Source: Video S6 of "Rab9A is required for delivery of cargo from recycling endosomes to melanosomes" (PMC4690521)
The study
The authors work with immortal mouse melanocytes, which make pigment organelles called melanosomes. They deplete Rab GTPases or partner proteins with shRNA, or use cells from mutant mice, and examine pigmentation, cargo location and the behaviour of recycling endosomes.

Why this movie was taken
It is one of a set filming the same marker in wild-type, knockdown and mutant cells. Here wild-type (melan-Ink4a) melanocytes were transduced with retrovirus carrying an shRNA against Rab32 (Rab32 sh-1; label "RAB32 sh"), then transfected with GFP-STX13 and filmed about 48 h later at 37°C and 5% CO2. Green is GFP-STX13, a SNARE membrane-fusion protein used to mark recycling endosomes. Single panel, widefield fluorescence; the melanosomes are not shown. A white box marks a region of the cell; the paper's figure shows enlarged insets, but whether this box is the same region is not stated. The file has 21 frames. The methods give streams of 3–5 min, but the frame interval is not stated; no clock or scale bar is visible.

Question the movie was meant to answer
What do GFP-STX13 structures look like in a Rab32-depleted melanocyte, and how do their shape, position and movement change over time?

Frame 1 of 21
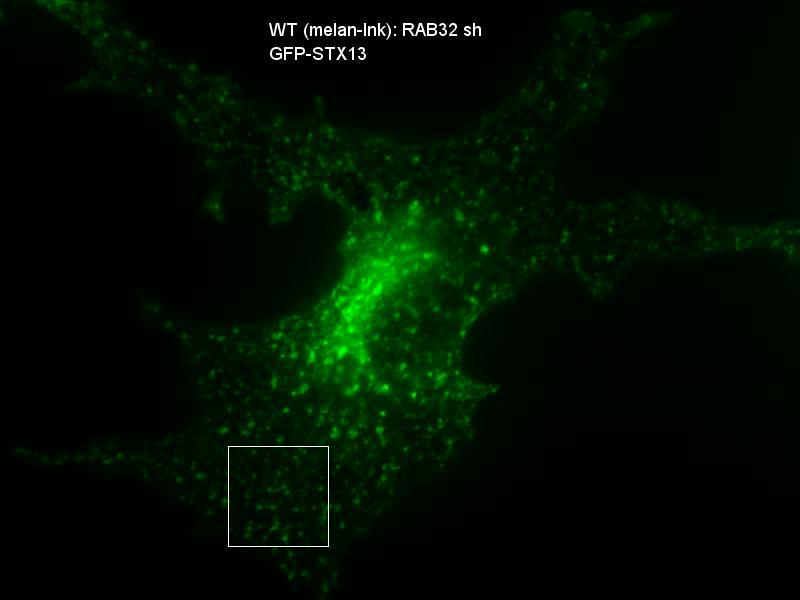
This melanocyte builds melanosomes by sending them cargo from its endosomes. In earlier work on melanocytes, recycling endosomes extended tubules along microtubules, with BLOC-1, AP-1 and the kinesin KIF13A taking part, and these tubules contacted maturing melanosomes to deliver enzymes such as TYRP1. STX13 is a SNARE on these endosomes, so GFP-STX13 shows where their membrane lies. Rab32, with its relative Rab38, is known to act in cargo delivery to melanosomes. The experiment asks whether the endosomes keep their tubular form, distribution and motility when Rab32 is depleted; Rab38 may still cover part of its role.

At the start, the cell holds much of its STX13 membrane in a dense band beside a dimmer rounded area that is probably the nucleus, consistent with a pericentriolar recycling compartment. The cell's thickness there would add to the widefield signal. The remaining STX13 lies in many separate puncta that reach into the dendritic processes, so endosomes still populate the periphery. In the boxed peripheral region they are mostly dots or short, slightly elongated bodies, with no clear long tubule network. That fits vesicular endosomes, perhaps from reduced tubulation, but one frame without the wild-type control cannot attribute it to Rab32 loss, and thin or dim tubules could be missed. Movement cannot be judged yet.

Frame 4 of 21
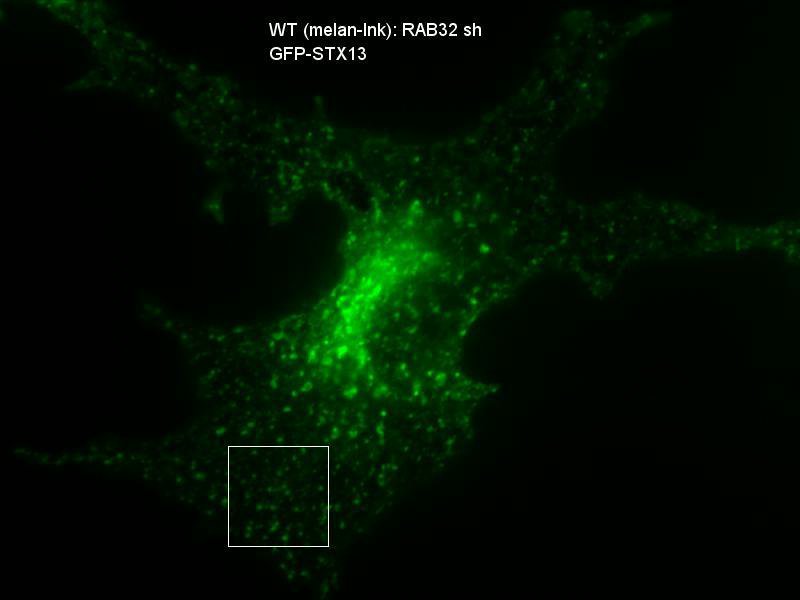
The cell keeps its STX13 endosomes in the same overall arrangement over these four frames, while individual bodies are remodelled within it. The dense juxtanuclear band holds its place and shape, and several larger endosomes around it, including an isolated bright one on the far side of the band, stay almost where they were. Such bodies are probably tethered or held by balanced motor pulls.

The clearest change is in one endosome between the band and the short pointed protrusion. It starts as a compact dot and, as faint signal beside it brightens and joins it, comes to cover about twice its first area. A second carrier docking or fusing there would explain this, STX13 being a fusion SNARE, but a body rising into focus would look similar. 

Among the smaller puncta in the cell body and processes, part of the pattern changes from frame to frame. With the frame interval unknown, I cannot separate motor-driven runs from diffusion. In the boxed periphery the endosomes remain dots and short bodies in nearly the same places, and no long tubule extends, so the mostly vesicular form persists beyond one snapshot. Linking it to Rab32 loss still needs the control.

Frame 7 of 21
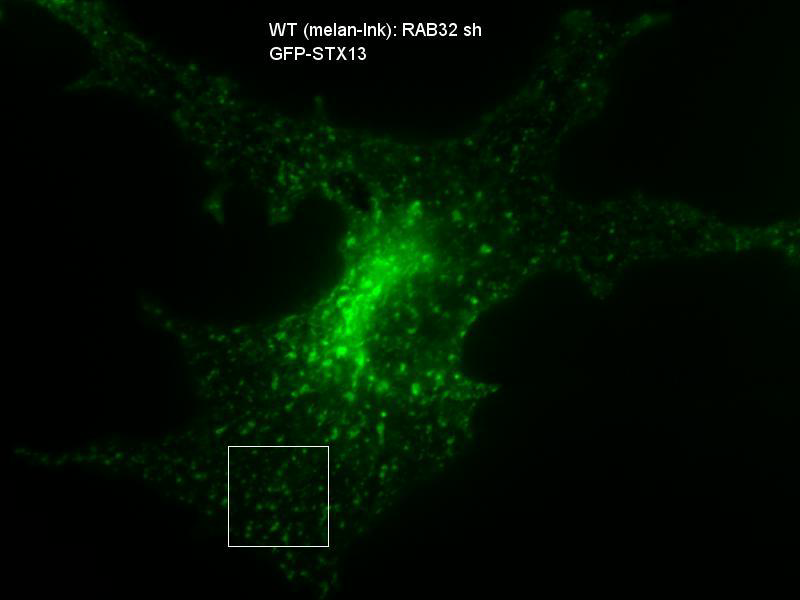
The cell still holds its recycling compartment in place while small amounts of STX13 membrane are remodelled at its edge. By the latest frame, a thin streak leads from the band's end nearest the box toward the cell body, where earlier frames showed a blunter tip and separate spots. This could be a short tubule drawn out by a microtubule motor, or a line of vesicles on one track. It is continuous in this frame only, so it merely hints that some tubulation persists, perhaps through residual Rab32 or Rab38.

The isolated endosome beyond the band, compact at the start, has broadened and become two-lobed without leaving its site. A small carrier docking on it or an elongated body turning would explain this; fusion is not resolved.

At the edge of the dimmer, probably nuclear area, an arc-shaped endosome has kept its place and outline since the first frame. It could be a short curved tubule, or one wall of a vacuole whose other side is dim or out of focus.

In the boxed periphery, the endosomes remain dots and short bodies that barely shift. This population therefore seems restrained, though fast excursions between frames would be missed.

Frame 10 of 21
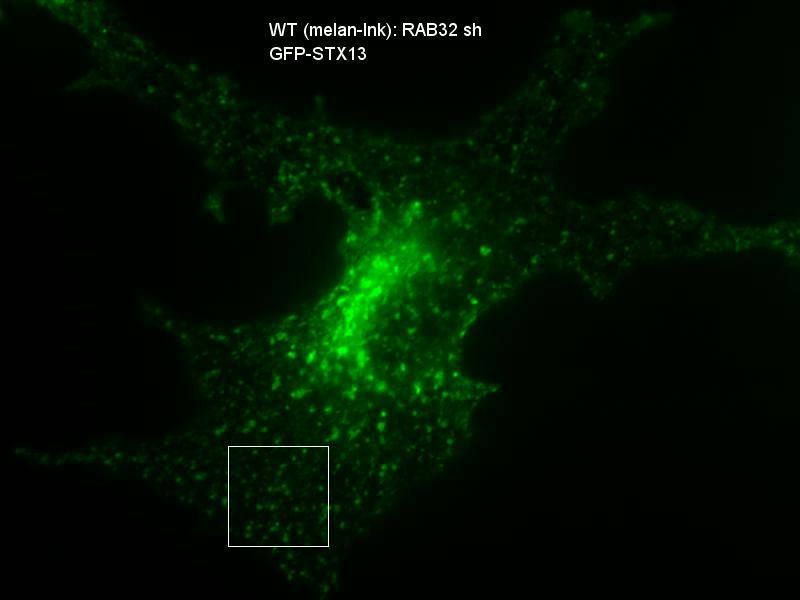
The streak at the lower end of the recycling compartment proves short-lived: the band again ends in a blunt, bright stub, with separate spots below. A tubule that retracted or underwent scission would explain this, but so would a line of carriers dispersing along a track.

Elongated membrane now appears at the opposite end. Between the band and the small STX13-free area above it, two endosomes that were separate become joined by a continuous, gently curved process, about four punctum widths long, in the last two frames. This is probably a tubule, since membrane fills the former gap; closely packed vesicles remain possible in widefield. In other work on wild-type melanocytes, punctate endosomes likewise gave rise to STX13-positive tubules (PMC6151265). Some tubulation therefore seems to persist after Rab32 depletion.

The arc at the edge of the probable nuclear area begins to look beaded, which fits a narrowing tubule or a row of vesicles. The lower member of a stacked pair below the band has crept toward the upper one, while the isolated two-lobed endosome holds its site, so restraint is not complete. In the boxed periphery the endosomes are still dots and short bodies, with no long tubule.

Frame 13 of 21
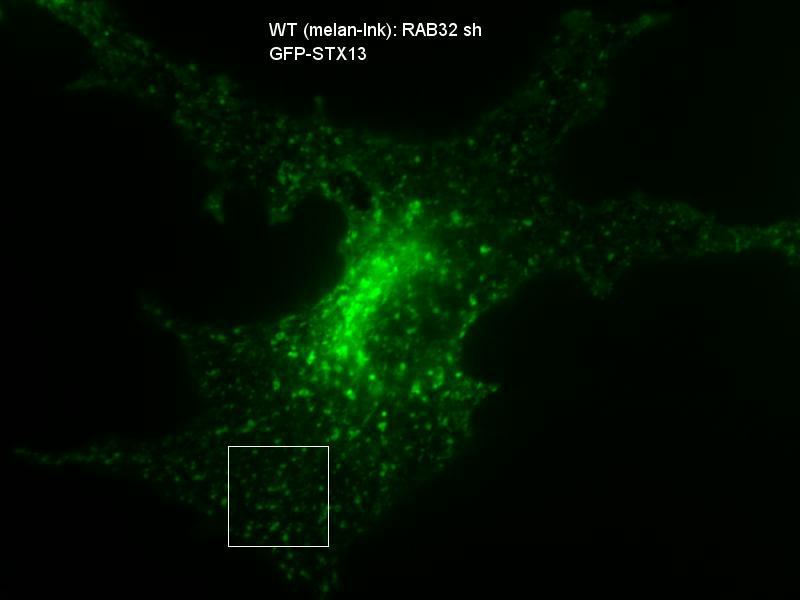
The cell keeps its recycling compartment anchored while endosomes near it extend and lose thin processes. The curved connection above the band persists for the next two frames and begins to thin in the middle by the latest one. Below the band, beside the stacked pair, a short rod lengthens into a thin, straight line several punctum widths long by this frame. Both look more like tubules than chance rows of vesicles, because each stays in one place and changes continuously. Just above the box, a curved endosome also shows a faint thin extension, strongest early in this interval. Short-lived tubules therefore still form in this cell, though no motor or microtubule is seen acting.

Near the short pointed protrusion, two endosomes cover slightly more area by the latest frame, and one opens into a C-shape around a dimmer centre. STX13 on the limiting membrane of a vacuole, or a bent tubule, would look like this; a merger is not resolved.

The isolated endosome beyond the band and the stacked pair barely move, extending the evidence for tethering or balanced motor pulls. Boxed endosomes remain dots and short bodies with small rearrangements.

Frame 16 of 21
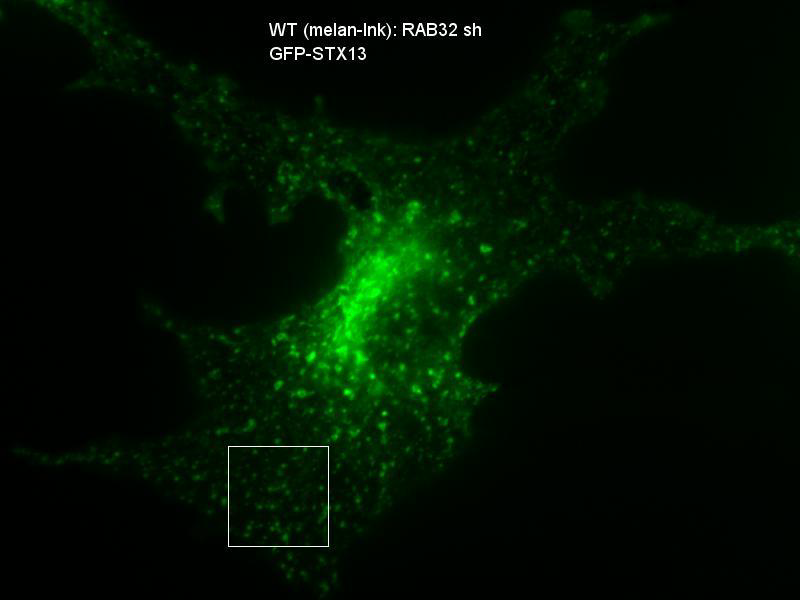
The cell keeps its recycling compartment anchored while its short-lived tubules resolve back into rounder bodies. Above the band, the curved connection gives way to two compact endosomes, the upper one now brighter. Scission, or retraction of membrane into each end, fits this sequence, although no cut is resolved and a focus shift could contribute. The thin line below the band likewise fades to a short remnant.

Just above the box, the opposite happens: two neighbouring endosomes lengthen toward each other and a faint bridge begins to fill the space between them. 

Near the short pointed protrusion, the C-shaped body breaks into a string of spots without losing much area, while its neighbour shrinks. That weakens the vacuole reading for the first and fits a bent tubule or vesicle cluster coming apart.

The isolated endosome beyond the band stays in place and reaches its broadest, still two-lobed as it has been for many frames, so this shape is lasting rather than a brief encounter. The stacked pair also stays put. Within the box, endosomes are still dots and short bodies, some lined up as if sharing a track, but no long tubule emerges. A link to Rab32 loss still rests on the control.

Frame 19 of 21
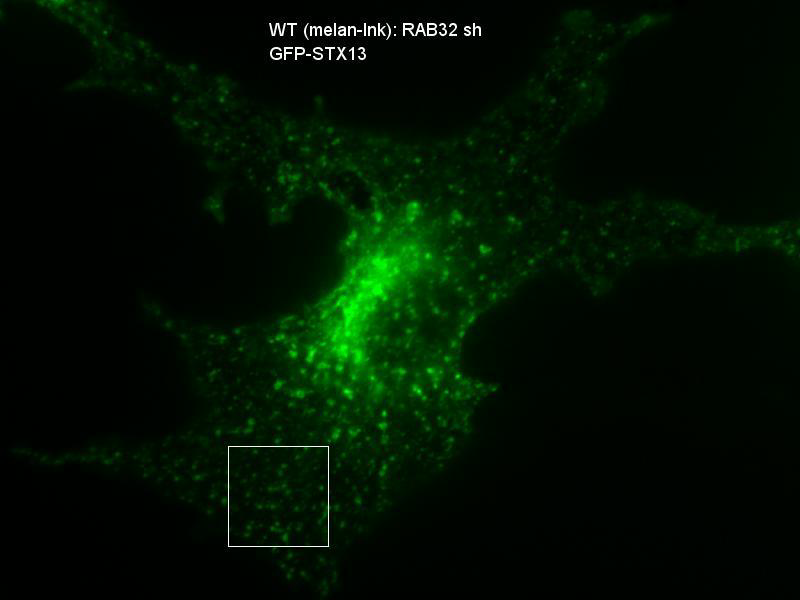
The cell now joins two peripheral endosomes by a thin membrane process just above the box. The faint bridge of the previous interval becomes continuous and stays so through these three frames, about three punctum widths long, while the bright body at one end changes shape. A tubule linking the two endosomes is the simplest reading, since the line keeps its place and both ends; a file of vesicles on one track remains possible in widefield. Tubules can thus still form in the periphery of this Rab32-depleted cell, perhaps through residual Rab32 or Rab38.

The recycling compartment and the larger endosomes hold their places. The isolated endosome beyond the band keeps its broad, lobed outline, becoming roughly triangular, which favours a lasting association or a reshaped single body. The stacked pair below the band also stays put.

Along the band's edge nearest the concave cell border, STX13 membrane forms fine, short streaks parallel to the band, clearest midway through the interval. These could be packed short tubules or vesicles aligned on microtubules, and none is seen growing outward. Within the box, dots and short bodies persist, with only small displacements.

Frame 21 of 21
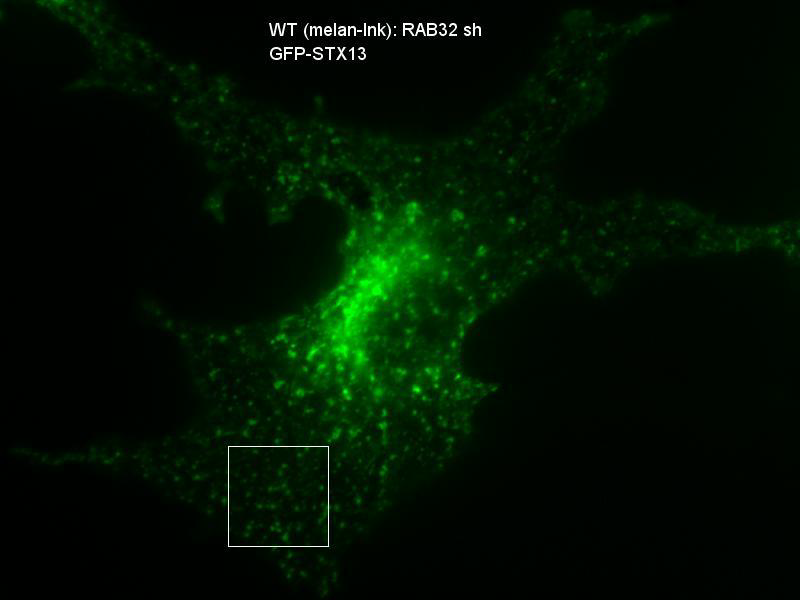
The cell ends the recording with its recycling compartment still anchored beside the probable nucleus and no net outward shift of STX13 membrane. Just above the box, the bridge between the two endosomes is still present but fainter by the last frame, and the curved body at its end has separated into a round body and a smaller one that stays attached to the bridge. This fits scission of an endosome while its tubule persists, though the cut itself is not resolved.

Fine streaks remain along the band's edge at the concave cell border, so some short tubules or aligned vesicles probably persist there. The isolated endosome beyond the band dims and swings its long axis round without becoming smaller, so turning, reshaping or a slight focus change would explain its new outline.

Within the box, dots and short bodies keep nearly the same pattern. Over the whole movie, then, this Rab32-depleted cell has mainly vesicular peripheral endosomes that jostle locally, with a few short tubule-like connections that form, last several frames and sometimes break up. Tubulation is therefore not abolished. Whether it is reduced must be decided against wild-type cells, with the knockdown level and Rab38's contribution known.

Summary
In melanocytes, earlier work shows recycling endosomes extending tubules along microtubules to deliver cargo to maturing melanosomes. GFP-STX13 shows where this endosomal membrane lies. Throughout frames 1–21, this Rab32-depleted cell keeps a dense recycling compartment beside its probable nucleus and many smaller endosomes in the cell body and dendrites. The compartment stays anchored while bodies around it are remodelled. An endosome near the short pointed protrusion about doubles its area in frames 1–4. A thin streak leaves the band's lower end at frame 7 and is gone by frame 10. Above the band, two endosomes are joined by a curved process in frames 9–12 and are two rounded bodies by frame 15. A thin line forms below the band around frame 13 and fades. Just above the box, two endosomes become linked by a bridge that is continuous in frames 17–20 and fainter at frame 21. The isolated endosome beyond the band is two-lobed from about frame 5 and stays near its site. Boxed peripheral endosomes remain dots and short bodies throughout. Elapsed times are unknown because the frame interval is not given.

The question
The movie answers this for one cell. Its peripheral endosomes are mainly dots and short bodies, with a stable juxtanuclear concentration and no net redistribution. Several short tubule-like connections still form and last a few frames, so tubulation is not abolished, though widefield images cannot always tell a tubule from a file of vesicles. Motion is mostly local: after removing drift, the boxed pattern at the end still correlates at about 0.8 with the first frame. In the one wild-type cell filmed in the same set, the boxed region is also mainly puncta, but with fine curved streaks between them that change from frame to frame, and the same correlation is about 0.56. That fits calmer endosomes in the depleted cell. It does not prove an effect of Rab32: other windows in the depleted cell vary widely (about 0.46–0.66 before drift removal), compression may exaggerate stillness in dim areas, and the frame intervals may differ. I could not measure whether tubules are fewer or shorter, because an automatic count missed most faint test tubules added to the images.

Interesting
1. Two endosomes just above the box become joined by a thin bridge over frames 13–20, then the body at one end separates. Above the band, a similar connection breaks into two rounded bodies. I am fairly sure of the sequence, less sure that these are single tubules undergoing scission. Confocal or super-resolution imaging at a known frame rate, with KIF13A and microtubules labelled, would test this.

2. Larger endosomes mostly stay near their sites, although one of a stacked pair creeps toward the other in frames 1–10. They could be tethered, perhaps to melanosomes, or held by opposing motors. I am fairly sure of the restraint, but not its cause. Labelled melanosomes, then depolymerising microtubules or actin, would test this.

3. A small area just above the band excludes STX13 throughout and changes slightly in outline. It could be a large vacuole, a cluster of light-absorbing melanosomes or a gap in the cell. The exclusion is clear, but its identity is a guess. Brightfield imaging with a membrane label and a fluid-phase dye would identify it.

